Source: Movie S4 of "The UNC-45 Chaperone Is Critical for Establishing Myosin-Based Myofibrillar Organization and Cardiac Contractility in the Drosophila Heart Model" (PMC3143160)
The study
UNC-45 is a chaperone that helps muscle myosin fold and accumulate. The authors lower unc-45 by RNAi in the fly heart, a contractile tube one cell layer thick, and study heart beating and structure using high-speed video, antibody staining and protein gels.

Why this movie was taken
It is part of a test of whether supplying extra UNC-45 from a transgene alters the hearts of knockdown flies. It shows adult hearts (the related figure uses 1-week-old flies) exposed by dissection in semi-intact preparations. The image is greyscale light microscopy with no fluorescent marker. Three clips of about 10 s each play one after another, from different flies: control; unc-45 knockdown (heart driver Hand-Gal4 with unc-45 RNAi); and knockdown plus UNC-45 transgene, labelled "Rescue", a genotype name and not an outcome. Scale bar 100 µm. No clock is printed; the exact frame interval is not given, and many frames are repeats.

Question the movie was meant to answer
How do heart width, wall movement and beat regularity compare among the three genotypes?

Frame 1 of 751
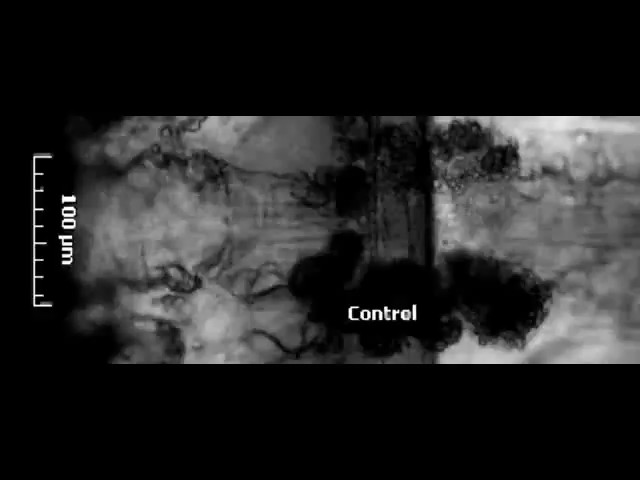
The adult fly heart is a tube one cell layer thick, running along the dorsal midline of the abdomen. Paired cardiomyocytes enclose its lumen, and their mostly circular myofibrils narrow the tube when myosin pulls on actin. The heart then relaxes and refills through valved side openings, the ostia, while alary muscles tether it to the body wall. The beat is myogenic, so a dissected heart can keep pumping in artificial hemolymph. Because UNC-45 helps myosin fold and accumulate, its loss should leave fewer working thick filaments. That could weaken wall shortening and change resting width; the transgene tests whether added UNC-45 changes those defects.

This is the control heart, with UNC-45 not knocked down. The tube spans the field between two irregular borders, roughly 70–80 µm apart in the wider stretch by the scale bar. Fine streaks along its length are probably the ventral longitudinal muscle fibres beneath the cardiac tube, and the looping strands at its borders are probably tracheae or alary attachments. Opaque masses, likely fat body or other adhering tissue, hide part of the wall, and the straight dark band across it is probably a cuticle segment edge. One frame cannot tell whether the heart is contracted or relaxed, so this width is not yet a diastolic value.

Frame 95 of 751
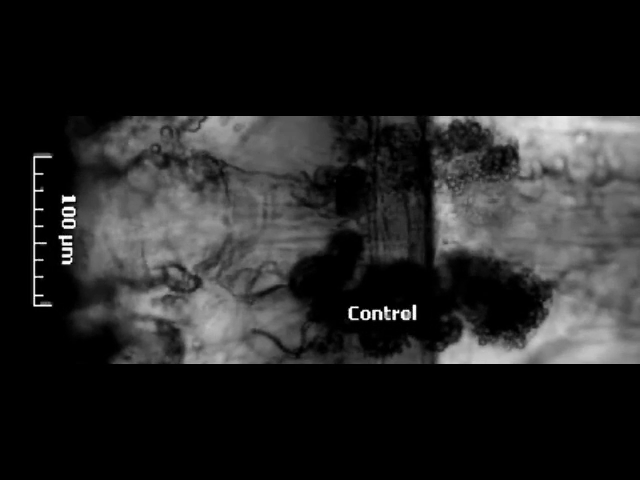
The control heart beats steadily, as a heart with intact myosin and a working pacemaker should. It squeezes five times by frame 95 (peaks near frames 4, 23, 43, 63 and 84), one beat every 20 frames, or about 0.8 s if the clip lasts 10 s. At each peak both borders move toward the midline while the cuticle band stays still, so this is muscle shortening rather than a shift of the preparation. The wider stretch narrows by roughly a quarter to a third, and the part tapering toward the band by up to about two fifths. Myosin in the circular myofibrils probably drives the squeeze; calcium removal then lets cross-bridges detach while elastic recoil and the alary tethers reopen the tube.

Border strands and adhering tissue are pulled inward with the wall, supporting their attachment to it. The open state at frame 1 now reads as diastolic, since the tube returns to it after every beat and holds it for about two thirds of the cycle. The even spacing suggests a single stable pacemaker.

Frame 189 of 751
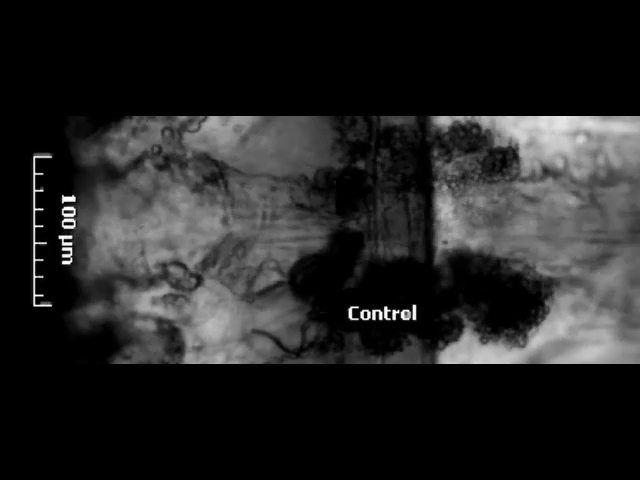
The control heart keeps its even beat, squeezing five more times (peaks near frames 105, 125, 145, 165 and 185) and refilling to the same resting width after each. At frame 125 the wider stretch narrows from about 84 µm to roughly 55–65 µm, and the part next to the cuticle band from about 74 to 45 µm, with attached strands and adhering tissue dragged along. The same depth at every beat suggests that the circular myofibrils shorten and release fully each time.

Frame 189 catches the end of the beat that peaked at frame 185: the wider stretch has nearly reopened, while beyond the cuticle band the streaks are still sharp and the wall has not fully released. The same order holds in every beat here. The stretch beyond the band relaxes some 0.06–0.07 s later, and at frame 123 the wider stretch is already closing while the far stretch is still. Excitation therefore probably passes from cell to cell, perhaps through gap junctions, as a wave running from the wider stretch past the band.

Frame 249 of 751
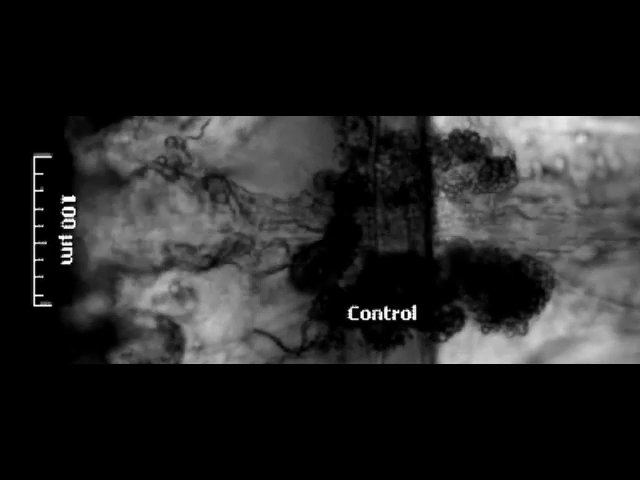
The control heart beats twice more (peaks near frames 205 and 227) and is caught in a third systole as its clip ends. At frame 249 both stretches are contracted together, and beyond the cuticle band the wall has pulled its adhering tissue toward the midline. Sharp lengthwise streaks appear there, probably ventral fibres and wall bunching into folds as the circular myofibrils shorten the circumference.

The tube is fully open at frames 199, 219 and 239, so the wall returns to the same diastolic width with no sign of residual tension. At frame 229 the stretch beyond the band is still streaked and drawn in while the wider stretch has nearly reopened. This repeats the late release seen at frame 189 and again fits a wave running from the wider stretch past the band.

The control benchmark is thus a resting tube about 75–85 µm wide, reversible shortening of a quarter to two fifths, and a regular rhythm: 13 contractions start in the clip, about 1.2 per second, and the intervals vary by only a few per cent.

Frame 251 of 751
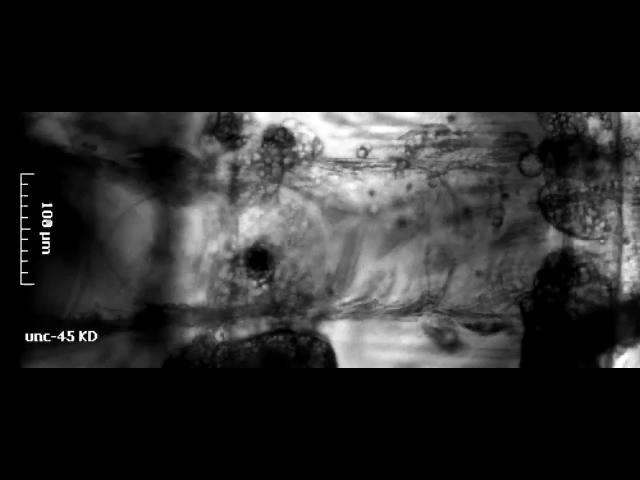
This is now a different fly, whose heart has unc-45 knocked down, so the jump in shape is not something one heart did. Its tube is strikingly wide: the two fibrous borders lie about 130 µm apart by this clip's own scale bar, against 75–80 µm for the open control. If those borders are the heart walls, even a fully relaxed control heart was much narrower, so the phase of the beat alone is unlikely to explain the gap, though individual or regional differences could contribute.

A dilated tube would fit the hypothesis: with less UNC-45, less myosin probably folds and assembles into thick filaments, so the circular myofibrils hold less tension and the wall gives way to filling pressure and alary pull. The broad oblique bands between the borders may be slack wall folds or loosely arranged fibres, but unlabelled light cannot show myofibrils or myosin content. One frame says nothing yet about contraction or rhythm.

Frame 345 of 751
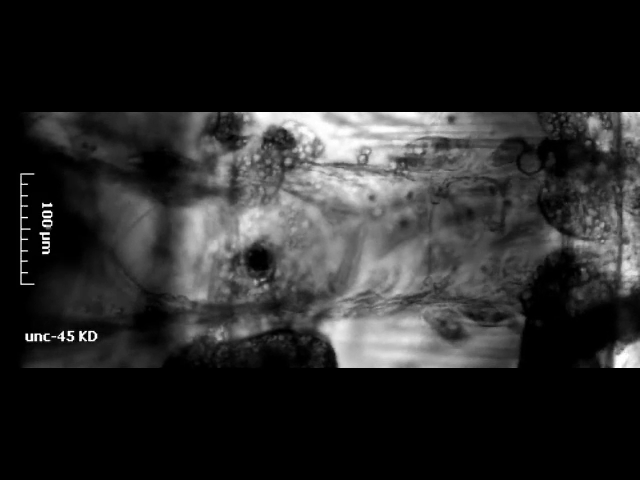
The knockdown heart contracts, but weakly and in bursts instead of single, spaced beats. It stays open from frame 251 to 277, about 1 s. From frame 279 to 305 the wall makes five quick twitches, mostly starting before the last has fully relaxed, and then it is still again until about frame 340. Frame 345 is the first and deep twitch of a new burst. Even then both borders move in by only about 5–10 µm, with the attached oval cell, probably a pericardial nephrocyte, drawn along. That is roughly 5–15% of the width depending on the stretch, so the contracted state stays wider than the open control. Frame 251 therefore reads as relaxed, which strengthens the case for diastolic dilation.

Because the wall twitches and recovers, activation and relaxation persist. Too few working thick filaments could explain the weak squeeze, and a wider circumference adds load by raising wall tension at a given pressure. Reduced calcium activation could look similar. The bursts and pauses show that the rhythm is irregular too, though whether pacing or conduction is at fault is not visible. The oblique bands deform little, so the slack-fold reading is less secure.

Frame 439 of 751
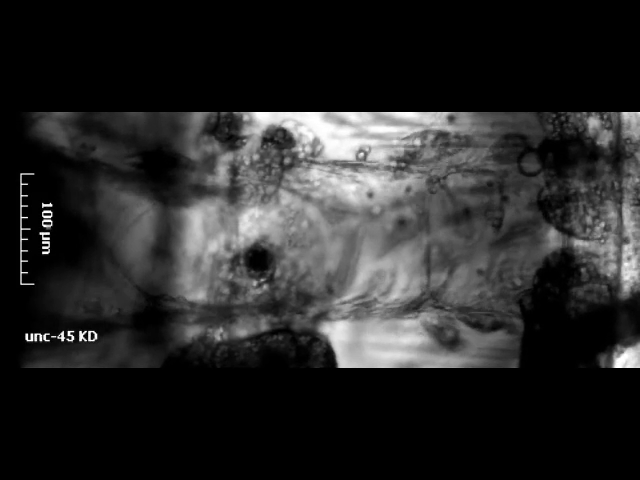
The knockdown heart runs through a second burst, pauses for about 1 s, and enters a third. The burst under way at frame 345 lasts until about frame 381, with six twitches only about 0.15–0.4 s apart. The tube is then open and still until about frame 407, when twitching resumes and continues through frame 439. The pericardial cell rides inward and outward with each twitch, by about 9 µm in the first of each burst and 5–7 µm in the rest.

The twitches are not equally deep, so the wall does not simply stop at one fixed limit. Later ones start from a partly relaxed wall and reach less far, perhaps because recovery between them is too short. Small folds gather just inside the border near the pericardial cell when the wall is in, and an oblique strand straightens there at frame 392, so local tissue slackens and stretches with the beat.

The control gave one squeeze and one rest in each cycle. Here long drawn-in spells are runs of partly fused twitches, so rapid firing explains them better than one prolonged contraction. Unstable pacemaking or re-excitation could drive such runs.

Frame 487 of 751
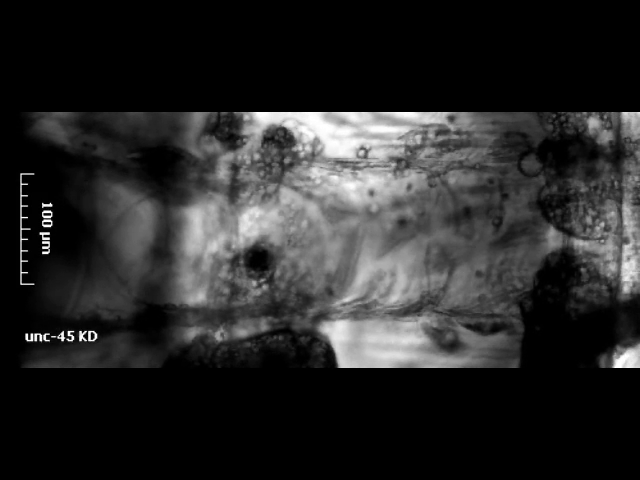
The knockdown heart finishes its third burst and then falls silent. The wall twitches again near frames 441 and 451, with its pericardial cell drawn about 6–7 µm inward, so 439 was a partial release between twitches. By frame 455 the wall has moved almost all the way out and the oblique strand just inside it is taut. No further contraction occurs through frame 487. The more shadowed stretch of tube also widens, so relaxation is not confined to one region. The whole burst lasted about 1.8 s and held seven twitches.

If the clip runs about 10 s over 250 frames, the silence so far spans about 1.3 s, longer than a whole control cycle. That argues against a wall permanently held in partial contraction: its cross-bridges can evidently detach and let recoil and alary pull reopen the tube. The alternation of fast runs with silent pauses, now seen three times, is an arrhythmia. It suggests that starting the beat is disturbed as well as force, perhaps because stretched or stressed cardiomyocytes fire unstably, but the movie does not show the electrical cause.

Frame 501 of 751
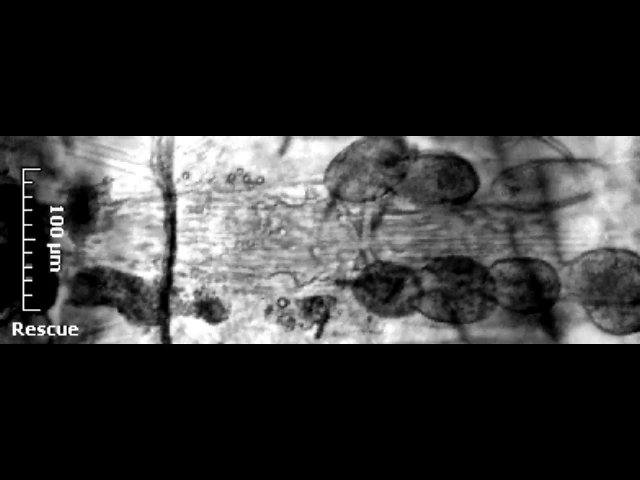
This is a third fly, with unc-45 knocked down and the UNC-45 transgene added, and its heart is far narrower than the knockdown heart. Its faint outer walls lie about 70 µm apart by this clip's own scale bar, with wavy strands running inside them and large oval pericardial nephrocytes flanking the tube. The contracted knockdown heart was still well over 110 µm wide, so beat phase alone is unlikely to explain the gap, though fly or region differences could contribute.

If the transgene restores myosin folding, circular myofibrils could regain enough tension to resist dilation. Fine lengthwise streaks resemble the control's probable ventral fibres. The width is close to the open control, but one frame cannot show wall movement or rhythm.

The knockdown heart stayed still through frame 499, so its last pause lasted at least 1.8 s, more than two control cycles. That clip thus ends as it ran, with bursts of weak twitches set apart by silent pauses.

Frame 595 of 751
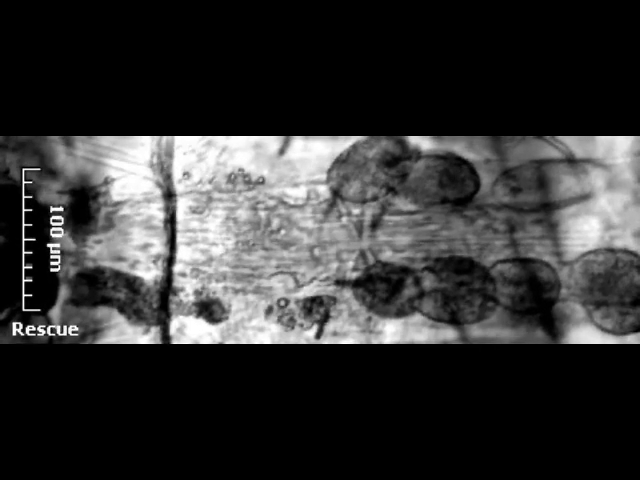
The rescue heart contracts strongly and refills, much more like the control than the knockdown. It beats six times (peaks near frames 507, 525, 541, 551, 569 and 580). Each time faint walls about 70 µm apart become sharply outlined at roughly 47–50 µm, so the tube narrows by about 30–35%, within the control's range and well above the knockdown's 5–15%. Wall edges darken and wrinkles gather, as expected if the wall thickens and folds as circular myofibrils shorten. It is fully open again at frame 595. Restored myosin folding could explain both resting tension and squeeze, but myosin is not visible here.

The rhythm is not like the control's. Most intervals are about 0.7 s, but the beats at frames 551 and 580 come early, about 0.4 s after the one before, and a full-length interval follows each. In ordinary beats the pericardial nephrocytes are first pulled about 4 µm away from the cuticle band and then swing back, so contraction probably starts beyond them and runs toward the band. In the two early beats they swing toward the band first, suggesting that these arise at another site and travel the other way.

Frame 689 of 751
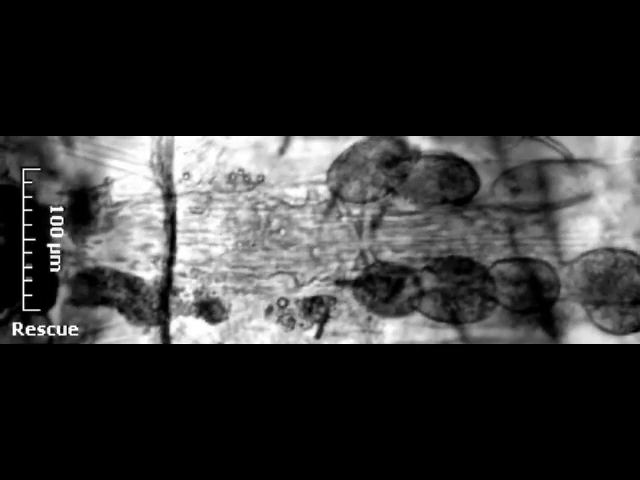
The rescue heart keeps squeezing well but unevenly, with seven beats in this interval (peaks near frames 599, 615, 629, 639, 655, 669 and 679). All are nearly as deep as each other: tissue attached beside the cuticle band moves inward 10–13 µm on one side each time, and the tube again narrows by about a third. Partly drawn-in frames such as 658 catch a wall on its way back. Shortening therefore looks close to the control's, and the tube reopens to the same width in its longer rests.

The intervals fall in a repeating pattern, about 0.6, 0.6 and then 0.4 s. The early beats at 639 and 679 again drive the pericardial nephrocytes toward the band before they swing back, the reverse of ordinary beats. At frames 641–642 the wall near the band has released while nephrocytes are still displaced, so their end of the tube relaxes last in this early beat. This supports a second pacing site that fires early and sends contraction the opposite way. Insect hearts can switch direction, as mosquito hearts do [PMC6121077], so reversal by itself need not be a defect.

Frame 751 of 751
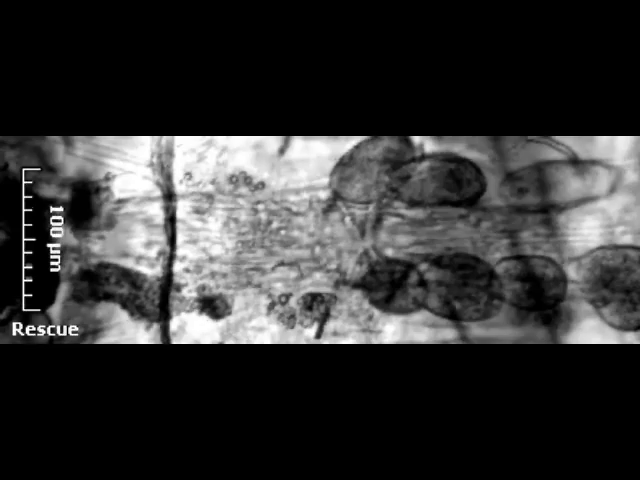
The rescue heart completes three more full beats (peaks near frames 697, 711 and 731) and is starting another as the movie ends. Frame 699 belongs to the release of the first, with nephrocytes swung toward the band. Frames 709–710 belong to the start of the second, when they are pulled away from the band before the wall beside it squeezes fully. Ordinary waves thus run from the nephrocyte end toward the band. At frame 719 only the nephrocyte end is pulled, by about 4 µm, while the wall near the band stays open, perhaps a contraction that failed to spread or a pull by neighbouring muscle. The beat at 731 then relaxes slowly and unevenly, and open width returns by about frame 745. Frame 751 shows a new wave setting out, with nephrocytes displaced and the wall near the band just beginning to follow.

Across these single flies, the knockdown heart is dilated, weak and fires in bursts; the rescue heart has near-control width and squeeze. That fits added UNC-45 restoring enough working myosin for wall tension and shortening. Its rhythm improves to separate full beats but stays irregular, with intervals from about 0.35 to 0.8 s against a steady 0.8 s in the control.

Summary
The adult fly heart is a myogenic tube whose circular myofibrils narrow it when myosin pulls on actin, then release so that recoil and alary muscles reopen it. Nominal times assume about 10 s per clip. The control heart (frames 1–249, 0–10 s) rested near 75–85 µm and narrowed by a quarter to two fifths in 13 evenly spaced contractions about 0.8 s apart, reopening fully between them. The unc-45 knockdown heart (frames 251–499, 10–20 s) rested near 130–145 µm and narrowed by only 5–15%. It twitched in three bursts (279–305, 341–381, 408–453), set apart by silent pauses of about 1 to at least 1.8 s. The rescue heart (frames 501–751, 20–30 s) rested near 70 µm and narrowed by about a third in 16 full beats, at uneven intervals of about 0.35–0.8 s, with some beats early. Loss of working myosin probably explains the knockdown's slack, weak wall, and restored folding the rescue, but the movie does not show myosin.

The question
The movie answers all three parts for these flies. Width: the relaxed knockdown heart (frames 251, 392) is much wider than the open control (1, 239) or rescue (513, 595), and even its contracted state (345) exceeds the open control. Wall movement: control (125, 249) and rescue (507, 579) shorten to a similar degree, and the knockdown far less (281, 345), although faint resting walls make the rescue value approximate. Regularity: the control interval varies by only a few per cent; the knockdown alternates fast, partly fused twitches with pauses, as does another knockdown heart filmed in the same study (Movie S1); the rescue beats singly but irregularly, its intervals varying by about a quarter. Added UNC-45 is thus associated with near-control width and shortening and with rhythm that is better than the knockdown's but not control-like. One fly per genotype here cannot exclude individual or regional differences.

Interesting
First, the rescue heart seems to have two pacing sites. In ordinary beats its pericardial nephrocytes are pulled away from the cuticle band and then swing back; in the four early beats (frames 551, 580, 639, 679) they swing in the opposite order. I am confident of the movement, and fairly confident that it marks waves travelling in opposite directions. Calcium imaging along the heart at full frame rate would show where each beat starts. Repeating it in many control and rescue hearts would show whether this belongs to the genotype or to this fly.

Second, the knockdown heart fires fast, weak twitches in bursts, yet reopens fully between them (392, 455–499). A lack of working myosin should weaken force but need not disturb rhythm. Stretch of the dilated wall might make cardiomyocytes excitable, or altered calcium handling might do so. I am sure of the bursts and unsure of the cause. Simultaneous voltage or calcium and wall-motion recording, with the wall artificially stretched in a control, would test it.

Third, the rescue heart recovers width and squeeze better than rhythm. Wall mechanics may need less UNC-45 than steady pacing does, or the irregularity may be ordinary variation between flies. I hold this tentatively, with one fly. Grading UNC-45 dose, and measuring myosin, width, shortening and interval variation in many hearts, would test it.

